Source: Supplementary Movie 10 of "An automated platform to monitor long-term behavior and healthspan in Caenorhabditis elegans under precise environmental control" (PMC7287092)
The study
The authors built HeALTH, an automated microfluidic system that houses single C. elegans in separate chambers, controls temperature and food, and films each animal repeatedly from the L4 larval stage until the end of its life.

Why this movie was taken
It is one of three example movies (10-12) of daf-16(mu86) insulin/IGF-1 pathway mutants, each following a different worm. Single panel: one worm in a circular chamber 1.5 mm in diameter, monochrome under red LED light, no fluorescent marker. Bacteria (E. coli HB101) flow through the device, with a brief stronger pulse of flow every hour; the compound C22 prevents viable progeny. The worm was kept at 20°C and OD600 10 from L4 to Day 1 adult, then at 25°C and OD600 5 from Day 2. The platform records 10 s clips (14 frames per second) twice an hour; the movie is a compilation of clips, played at twice speed, with the stage or day of adulthood printed at the bottom. Time therefore jumps between labels. No scale bar.

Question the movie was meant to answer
How do the appearance and movement of one daf-16 worm compare from one labelled age to another?

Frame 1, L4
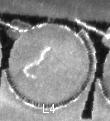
The system is one *C. elegans* and the neuromuscular machinery that moves it. Cholinergic motor neurons contract body-wall muscle on one side while GABAergic neurons relax the opposite side. Pressurised body fluid and an elastic cuticle turn that alternation into bends, which proprioceptive feedback helps pass along the body. The pharynx pumps in the flowing bacteria that fuel this work and growth.

This worm lacks functional DAF-16, the FOXO transcription factor. In wild type, insulin/IGF-1 signalling through DAF-2 and AKT holds much of DAF-16 in the cytoplasm; when signalling falls or stress rises, it enters nuclei and activates stress-resistance, metabolic and protein-maintenance genes. Other work shows that daf-16(mu86) worms are short-lived [PMC4656132], so the movie asks how one animal's body and movement change with age without that protection.

At L4, the last larval stage, the worm is slender, roughly 0.9 mm along its curve judged against the chamber, and stands out brightly, probably because its tissues scatter light. It lies away from the wall with a gentle bend in one half and a sharp one near the other end. Its muscles may be holding one phase of a swimming stroke or turn, or bending one end while the trunk rests; one still cannot separate these, or show speed, direction or which end is the head.

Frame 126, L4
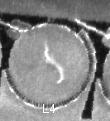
The L4 worm dwells for about two-thirds of this clip, then breaks into fast swimming. For some 6 s its trunk holds nearly the same gentle curve and place while the sharply bent end swings from one side to the other and then makes small adjustments. Head and neck muscles have their own motor neurons and can search for bacteria while the trunk is held, so that end is probably the head. In other studies, food favours dwelling partly through serotonin.

The trunk then joins in, and for the remaining 3 s the whole body thrashes through deep C-shapes, hooks and S-shapes, looking completely different every 0.3 s. Motor neurons are now driving strong alternating contractions on the two sides of the body. The change happens within continuous filming, so it is a real switch of behavioural state: in liquid, C. elegans is known to alternate between bouts of rhythmic swimming and quiescence [PMC2834598]. The bout carries the body's centre about 0.3 mm and reorients it. That initial displacement is toward the end opposite the one that searched, which leaves the head assignment uncertain. At this age, stillness clearly does not mean inability, and nothing here reports an effect of daf-16 loss.

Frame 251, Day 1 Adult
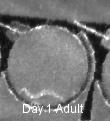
The young adult is dwelling, in contrast to the swimming bout that ended the L4 clip: it stays near the chamber wall and moves mainly one end while the trunk holds a shallow arch. That end, probably the head, starts hooked, extends along the wall, then curls back into a tight bend as the worm slips roughly 0.1 mm toward its opposite end. The trunk bends shift with the body and no clear wave travels along them, so this could be a weak reversal or drift in the flow. Head and neck motor circuits are probably sampling bacteria while the trunk wave generator stays quiet, as in the first part of the L4 clip.

Between the labels the worm should have completed its last moult and matured its gonad, but neither is visible here. Its traceable length is still about 0.9 mm, though faint tips may hide growth. It looks dimmer and more beaded, but the lighting also changed, so this is not evidence of tissue decline. Low displacement at this age, with the head still active, reads as behavioural state rather than ageing.

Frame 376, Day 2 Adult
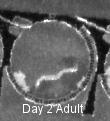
The Day 2 adult stays in place but recruits more of its body than on Day 1. One half and its end keep almost the same position while the other half first bends more steeply, then opens in two quick steps, carrying its tip outward by roughly 0.1 mm as the midbody bend relaxes. Body-wall muscle on the inside of that bend is probably relaxing while the opposite side contracts. No full wave travels along the trunk, so this looks like repositioning while dwelling, with brief bursts of motor drive separated by pauses. A thin tip kinks at the moving end, but I cannot tell head from tail here.

The body looks broader and brighter, consistent with adult growth, though contrast also changed; its traceable length is still about 0.9 mm. Bright clumps now lie by the wall and stay still as the worm moves. They are probably packed bacteria, possibly with inviable eggs, since C22 blocks viable progeny rather than egg production. Low displacement alone still does not indicate decline, and the scheduled warming and food change complicate comparison.

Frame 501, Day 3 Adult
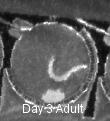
The Day 3 worm is dwelling, with its trunk almost still. Body-wall muscle and the elastic cuticle hold a deep U-bend: the inner arm keeps its place, while the arm nearest the wall swings outward very gradually, by about 0.03 mm over the whole clip, and its tip makes small deflections and straightens again. A change that slow fits slowly shifting muscle tone rather than a locomotor wave. The moving end is probably the head, because the opposite end fades to a fine point, so head and neck motor circuits seem active while the trunk generates no wave. Feeding or brief quiescence would both look like this, and pharyngeal pumping cannot be resolved. A held bend is not evidence of paralysis.

The worm now traces about 1.0 mm, compared with 0.9 mm on Day 2, which fits continued adult growth, although faint tips make the estimate uncertain. Yesterday's wall clumps are gone, and one compact mass sits beside the wall. Flow pulses have probably moved or cleared the earlier debris, and the new mass is probably bacteria, perhaps with inviable eggs from peak laying.

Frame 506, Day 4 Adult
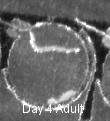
The Day 4 worm has moved to another part of the chamber and changed posture, which suggests that it still repositions itself between clips, although the flow pulses could also have carried it. Yesterday's deep U is gone: most of the trunk is now nearly straight, with one sharp bend about a third of the way from the end that meets the chamber rim near an opening. Body-wall muscle is probably contracting on the inside of that bend, with little left-right difference along the rest. This could be a turn, a probe of the wall or a held posture; a single view cannot separate these or show a decline in speed.

The worm traces roughly 1.1 mm, slightly longer than on Day 3, so adult growth is probably continuing slowly. Bright spots at the free end are weak evidence of tissue change at this resolution. The probable bacterial mass is now spread along the wall, so flow or the worm has probably reshaped it.

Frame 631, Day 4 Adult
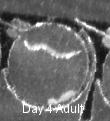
The Day 4 worm now sends a slow bending wave along its trunk, a clear sign that its locomotor circuit still works. The sharp bend travels from about a third of the body length from the rim opening to just past the midbody, becoming shallower, while the end near the opening flexes one way and then the other, launching new bends behind it. That end is probably the head and this is probably a forward-type wave, since forward movement runs head to tail and the far end is thin and faint. Motor neurons are probably passing contraction from segment to segment through proprioceptive coupling.

The worm gains almost no ground: its far tip shifts less than 0.1 mm, so the wave is probably slipping in fluid or opposing the flow. The wave covers less than a third of the body in about 9 s, far slower than the L4 thrashing or the roughly 2 Hz swimming known in young adults. Ageing need not be the cause: the authors report that worms on the chip change from swimming to more crawling-like movement as they grow into the confined chamber, and higher mechanical resistance is known to shorten and slow the wave [PMC4277086]. The trunk's stillness on Day 3 probably reflected behavioural state.

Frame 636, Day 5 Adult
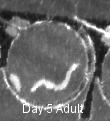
The Day 5 worm can still shape its whole body: its body-wall muscle forms two clear, opposite bends, one near each third of the trunk, both deeper than the shallow bends that closed Day 4. Motor neurons are probably still contracting opposite sides in neighbouring segments, so the alternating pattern survives without DAF-16. This posture fits a crawling-type wave or a pause within one, and one view cannot show whether the bends are travelling. The worm now lies across the chamber from its last position, by active movement, flow pulses or both between clips.

Its length is about 1.1 to 1.2 mm, little changed from Day 4, which suggests that growth has slowed. The trunk looks smoother and more evenly bright than yesterday's beaded one, but contrast changed too, so this says little about tissue health. The probable bacterial mass has become a compact clump beside another part of the wall, so flow or the worm has probably moved or replaced it.

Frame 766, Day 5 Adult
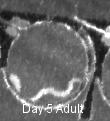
The Day 5 worm makes a brief whole-body shift, then settles into dwelling with one active end. Early on, its two opposite trunk bends move toward the end nearer the chamber's side channel, while the whole body moves about 0.15 mm closer to the wall and the other tip slides along it. The bends and the body slip in opposite directions, as a weak propulsive wave would produce. The bacterial mass stays put, which argues against a strong flow pulse.

The trunk bends then almost stop, so the wave was short-lived. The active end keeps working: it hooks inward, opens, swings outward and finally bends sharply the other way. Because that last bend forms while the trunk is nearly still, local muscle is probably driving it, and this end is probably the head. The early shift would then be a small reversal, though if this end is the tail it was forward movement. Local control of bending persists without DAF-16, but this does not measure peak locomotor ability.

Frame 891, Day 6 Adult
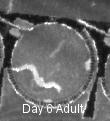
The Day 6 worm makes one early whole-body adjustment, then dwells, much as on Day 5. It first holds one deep trunk bend; then the half near the wall arches the opposite way and the far tip swings about 0.15 mm and hooks, leaving alternating bends. Motor neurons are thus still coordinating opposing body-wall muscle contractions without DAF-16. The new arch deepens and shifts slightly inward from the wall, but the body hardly advances, so this is at most a brief, weak wave.

The trunk then nearly freezes while the wall-side end lifts about 0.1 mm and its tip kinks. Local control there suggests this is the head, though both ends taper.

A small bump just past midbody stays with the worm as it bends. It could be the vulva, perhaps protruding, or a clinging egg or debris. Length remains near 1.2 mm, so growth has probably plateaued; the pause alone does not show locomotor decline.

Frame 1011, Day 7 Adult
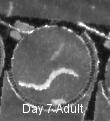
The Day 7 worm stays almost completely still for most of the interval, including both ends, then makes one small late adjustment. Its muscles and elastic cuticle first hold two opposite trunk bends. Then the end nearer the wall straightens its slight kink and draws inward about 0.05 mm, while the neighbouring bend deepens and both bends shift toward that end. Body and bends moving in opposite directions fits the start of a weak wave, but which end is the head is unclear, so I cannot call it forward or backward.

Motor neurons can therefore still recruit opposing muscles without DAF-16. The long pause lacks the active head seen on earlier days and could be quiescence or early age-related decline, which this one interval cannot separate.

The Day 6 bump is no longer evident, which favours a clinging egg or debris over a protruding vulva, though rotation could hide either. Length is about 1.3 mm, consistent with a growth plateau. The side-wall mass is gone and the other is larger, probably through flow between clips.

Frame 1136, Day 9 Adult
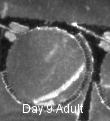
The Day 8 worm makes no bend, wave or head search, yet it is not completely motionless. Its trunk holds the same gentle opposing bends with hooked ends, while one half creeps sideways by only about 0.01 mm over the whole clip as the chamber and debris stay fixed. Slowly changing body-wall muscle tone could do this, though passive settling cannot be excluded. The posture differs from Day 7's, so muscle probably reshaped the animal between clips, and this was a pause rather than paralysis. A second day with little or no head searching makes age-related decline in neuromuscular drive or arousal more plausible, though quiescence still fits and a short clip could simply miss activity.

By Day 9 the alternating bends are gone: the worm lies as one smooth, shallow arc, with both ends at or near the wall. Left-right muscle tone is probably more balanced, through relaxation, a passing straight phase or flow pressing the body outward. Immobile, dying worms can also look straight, but one posture cannot show that. Length stays near 1.2 mm, so the body has not visibly shrunk, and the brighter outline may reflect changed imaging.

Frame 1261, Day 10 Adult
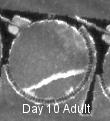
The Day 9 worm makes one tiny whole-body shift, then stays nearly still. About 2 s into the clip its arc starts to lift inward, away from the nearest wall; most of the 0.01 to 0.02 mm change comes within roughly 1 s and is largest around the trunk. The chamber and neighbouring debris do not move, so a brief, weak contraction of body-wall muscle is the likelier cause, although gentle flow acting on the body alone remains possible. There is no head searching and no bend travels. With the slow creep on Day 8 and one small late movement on Day 7, this fits spontaneous activity that is fading rather than abolished. Ageing could be weakening motor drive, muscle output or arousal, but quiescence still fits, and without a comparison strain the change cannot be attributed to daf-16 loss.

By Day 10 the worm's arc has reversed, with the midbody bowing inward from the wall and both ends displaced roughly 0.2 to 0.3 mm around the rim. If the worm did this itself, muscle on the opposite side has contracted. A flow pulse rolling a weak or limp body between clips could produce the same reversal, so the new posture alone does not prove that it is alive. Length remains near 1.2 to 1.3 mm, with no clear shrinkage.

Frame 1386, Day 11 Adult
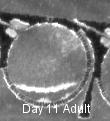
The worm stays motionless through the Day 10 clip: its trunk and both ends hold the same inward-bowed curve, with no head searching and not even the slight shifts of Days 8 and 9. Spontaneous activity has therefore fallen further in what is sampled. Weakened motor drive, failing muscle or low arousal could each explain it, and so could death; pharyngeal pumping, which might separate them, cannot be resolved.

By Day 11 the curve has reversed again, with the midbody bowing toward the wall and the body about 0.2 mm nearer to it. A living worm could do this by contracting muscle on the opposite side. However, the new arc roughly follows the rim, and the nearby probable bacterial masses have also been rearranged, so flow could have carried and bent a limp body. Only movement within a clip would settle whether it is alive.

Length remains about 1.2 mm, so the body shows no clear shrinkage.

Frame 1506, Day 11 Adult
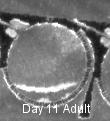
The worm makes no visible movement on Day 11: its trunk and both ends keep the same shallow arc, with no head searching, bending wave or tip twitch. This is the second sampled day in a row without movement inside a clip, after only very slight shifts on Days 8 and 9, so the change since the active Day 4 to 6 animal looks lasting and is less easily explained by a chance pause.

The neighbouring debris and a faint haze, probably bacteria, also hold their places. A strong flow pulse is therefore unlikely to be pinning the worm, and the stillness comes from the animal itself. The arc needs no muscle work, because an elastic cuticle and body contents can hold a passive shape.

Deep age-related loss of motor drive or muscle output, and death, now both fit better than brief quiescence. In other studies, very old worms that no longer move spontaneously can still respond to touch, so stillness alone does not date death.

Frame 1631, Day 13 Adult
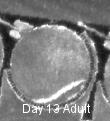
The Day 12 worm is clearly alive: it makes its largest movement within a clip since Day 7, so the stillness of Days 10 and 11 was not death. It starts with a deep trunk arch and a small opposite bend behind the tip nearest the wall. That bend gradually straightens and then joins the arch, shifting the segment behind the tip by roughly 0.15 mm, while the tip stays near the wall and the opposite end draws in only slightly. The change spans several seconds. The whole chamber is jolted briefly midway, but the bend was already reversing before that, and the debris does not move relative to the chamber. Local body-wall muscle, rather than flow or vibration, is therefore probably reversing the bend. The active end may be the head.

Motor neurons can thus still drive bending, but slowly and without a sustained wave, which fits an age-related decline in spontaneous activity rather than paralysis. By Day 13 the worm lies in a shallow S along the wall, probably through its own movement. It traces about 1.0 to 1.1 mm, perhaps early shrinkage, though faint tips could explain this.

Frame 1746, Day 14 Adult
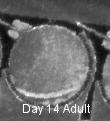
The Day 13 worm can still move on its own, but only weakly and locally. It holds its shallow S for the first part of the interval. The end along the wall then lifts inward by roughly 0.05 mm, sharpening the bend behind it, and the far tip draws in by less than 0.05 mm. The bend then eases slightly without spreading into a wave. The neighbouring debris stays put, so body-wall muscle on the inside of that bend is probably contracting rather than flow pushing it. With Day 12, this suggests that motor neurons and muscle still work but are seldom or only weakly engaged.

By Day 14 the S has become one smooth arc following the rim. The debris and bacterial haze are also rearranged, so flow could have shaped the worm, and this posture alone does not show whether it is alive. Its dimmer, softer outline could reflect tissue change, but contrast fell elsewhere too. It now traces at least 1.1 mm, with ends lost in the haze, which weakens my Day 13 suggestion of shrinkage.

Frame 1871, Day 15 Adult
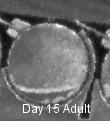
The Day 14 worm makes no visible movement during the sampled interval: its trunk and traceable ends hold the same arc, with no head searching or tip lift beyond flicker. After the weak local bends of Days 12 and 13, this fits rare, low-drive activity. The false alarm on Day 11 shows that one still clip cannot establish death.

By Day 15 the arc is flatter, and its midbody lies roughly 0.05 mm farther from the wall, while the ends stay close to where they were. The neighbouring wall debris keeps much the same arrangement, which makes a strong flow pulse less likely than at the previous change. Body-wall muscle may have shifted its left-right balance slightly, but elastic recoil of the cuticle or gentle flow could also straighten a limp body. This small change between clips therefore does not prove that the worm is alive. It still traces about 1.1 to 1.2 mm, with no clear shrinkage.

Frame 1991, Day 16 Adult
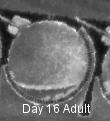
The worm has probably lost spontaneous movement, and death is now more likely than at any earlier age. Through the sampled Day 15 interval neither its trunk nor its ends move beyond flicker, the second such day after the weak bends of Days 12 and 13.

By Day 16, once the small shift of the whole chamber is discounted, the worm lies in almost the same place, within about 0.02 mm, with almost the same shallow arc. On Days 10 and 11 its clips were also still, yet its posture differed from one day to the next, so this near match across a label change adds to the evidence for lost muscle activity. A cuticle can hold such an arc without motor drive.

The neighbouring wall debris also keeps much of its arrangement, so hourly flow pulses have probably rearranged little here. A very weak worm that still responds to touch remains possible. Its length, about 1.1 to 1.2 mm, shows no clear shrinkage or collapse.

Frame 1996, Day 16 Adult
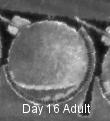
The worm makes no visible movement in these first moments of Day 16: its trunk keeps the same shallow arc along the wall, and neither traceable end lifts, hooks or searches. Only a fraction of a second is covered, so on its own this says little. Its weight comes from the match with Day 15 in posture and place, which fits lost spontaneous motor activity: motor neurons no longer driving body-wall muscle, or muscle no longer responding, while the elastic cuticle holds the shape.

The faint mottling in the open chamber, probably bacteria, shows no clear drift in so short a time, so it does not report whether food is flowing past the worm. Death is likely but unproven, because pharyngeal pumping and touch responses cannot be seen.

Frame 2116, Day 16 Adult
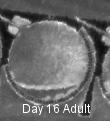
The worm again shows no spontaneous movement on Day 16: through the whole clip its trunk keeps the same shallow arc and neither traceable end lifts or searches, apart from a slight shift shared with the whole chamber. This is the third still day in a row, and its motor circuit or muscle has probably failed. The smooth outline and length of about 1.1 to 1.2 mm show that the cuticle still holds the body together, so death, though likely, is still unproven.

Across ages, the worm swims at L4, coordinates whole-body bends up to Day 6, falls nearly silent from Day 7 to 11, makes weak local bends on Days 12 and 13, then stops. This suggests that spontaneous drive failed before the muscle's capacity to contract. Other work fits that order: in ageing worms, motor neurons release less transmitter from about Day 7, while muscle responses hold until about Days 11 to 15 [PMC3895751]. Without wild type in this movie, the decline cannot be assigned to daf-16 loss.

The haze keeps the same fine pattern throughout the clip, so it is probably settled or attached material, perhaps bacteria, rather than food carried past the worm.

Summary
The worm moves when motor neurons contract body-wall muscle on one side and relax the other; fluid pressure, elastic cuticle and proprioceptive feedback turn this into bends. At L4 it dwells for about 6 s, moving one end, then bursts into about 3 s of vigorous whole-body swimming. On Days 1–3 it remains largely in place with local movements, so low displacement alone does not mean decline. A slow bending wave crosses part of the trunk on Day 4, and brief, weak shifts of alternating bends appear on Days 5 and 6. Traceable length rises from about 0.9 mm at L4 to about 1.1 mm by Day 4, then stays near 1.1 to 1.25 mm apart from shorter traces on Days 12–13, when the ends may be hidden. On Day 7 the worm makes one small adjustment, on Day 8 it only creeps by about 0.01 mm, and on Day 9 it shifts by 0.01 to 0.02 mm; Days 10 and 11 are still, although posture changes between clips. Weak local bends return on Days 12 and 13. No movement is visible on Days 14–16, and posture barely changes from Day 15 to 16. Loss of spontaneous movement, probably death, is the best reading.

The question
The movie answers this partly. The worm is slender and swims with deep bends at L4, is longer and broader by Day 4, forms opposite trunk bends through Day 8, and lies in shallow curves near the wall on Days 13 to 16. Movement falls from swimming at L4 to slow coordinated bending on Days 4–6, to tiny shifts or none on Days 7–11, local bends on Days 12–13, then stillness. Part of the early slowing may be confinement: the authors report that worms turn from swimming to more crawling-like movement as they grow in the chamber. Each label is one clip of about 9 s, so absence of movement is weak evidence for any single day. Two other daf-16 worms in the companion movies also fall nearly still from about Day 8 and Day 10, while one wild-type worm on the same schedule still moves within clips on Days 17–18. That direction fits shorter healthspan without DAF-16, but so few animals and clips prevent a measured rate, a date of death or attribution to daf-16 loss.

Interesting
1. Local bending returned on Days 12–13 after tiny shifts on Days 8–9 and still clips on Days 10–11. Muscle may remain usable while arousal or motor drive falls, or the clips missed rare bouts. In other work, ageing motor neurons release less transmitter from about Day 7, before muscle responses weaken around Days 11–15 [PMC3895751]. The return is clear, the cause uncertain. All clips, plus blue-light or touch responses and muscle-versus-motor-neuron optogenetic stimulation, could separate these.

2. Whole-body coordination disappeared from view before local bending. Segmental coupling or proprioception may fail before local contraction, or the worm may simply have stopped attempting waves. Confidence is low to moderate. Calcium imaging of motor neurons and muscle during evoked swimming, with age-matched wild type, would test this.

3. Haze, probably bacteria, became more evident in the open chamber late in life and kept a fixed fine pattern within clips, so it is probably settled or attached. All three daf-16 chambers develop it from about Day 10 onward, while one wild-type and one daf-2 chamber show little even when older. Less feeding or stirring by failing worms could let bacteria collect, but clogging or biofilm shared by one device run would look the same. Confidence is low. Pharyngeal pumping counts, fluorescent bacteria and worm-free control chambers in the same run would distinguish these.

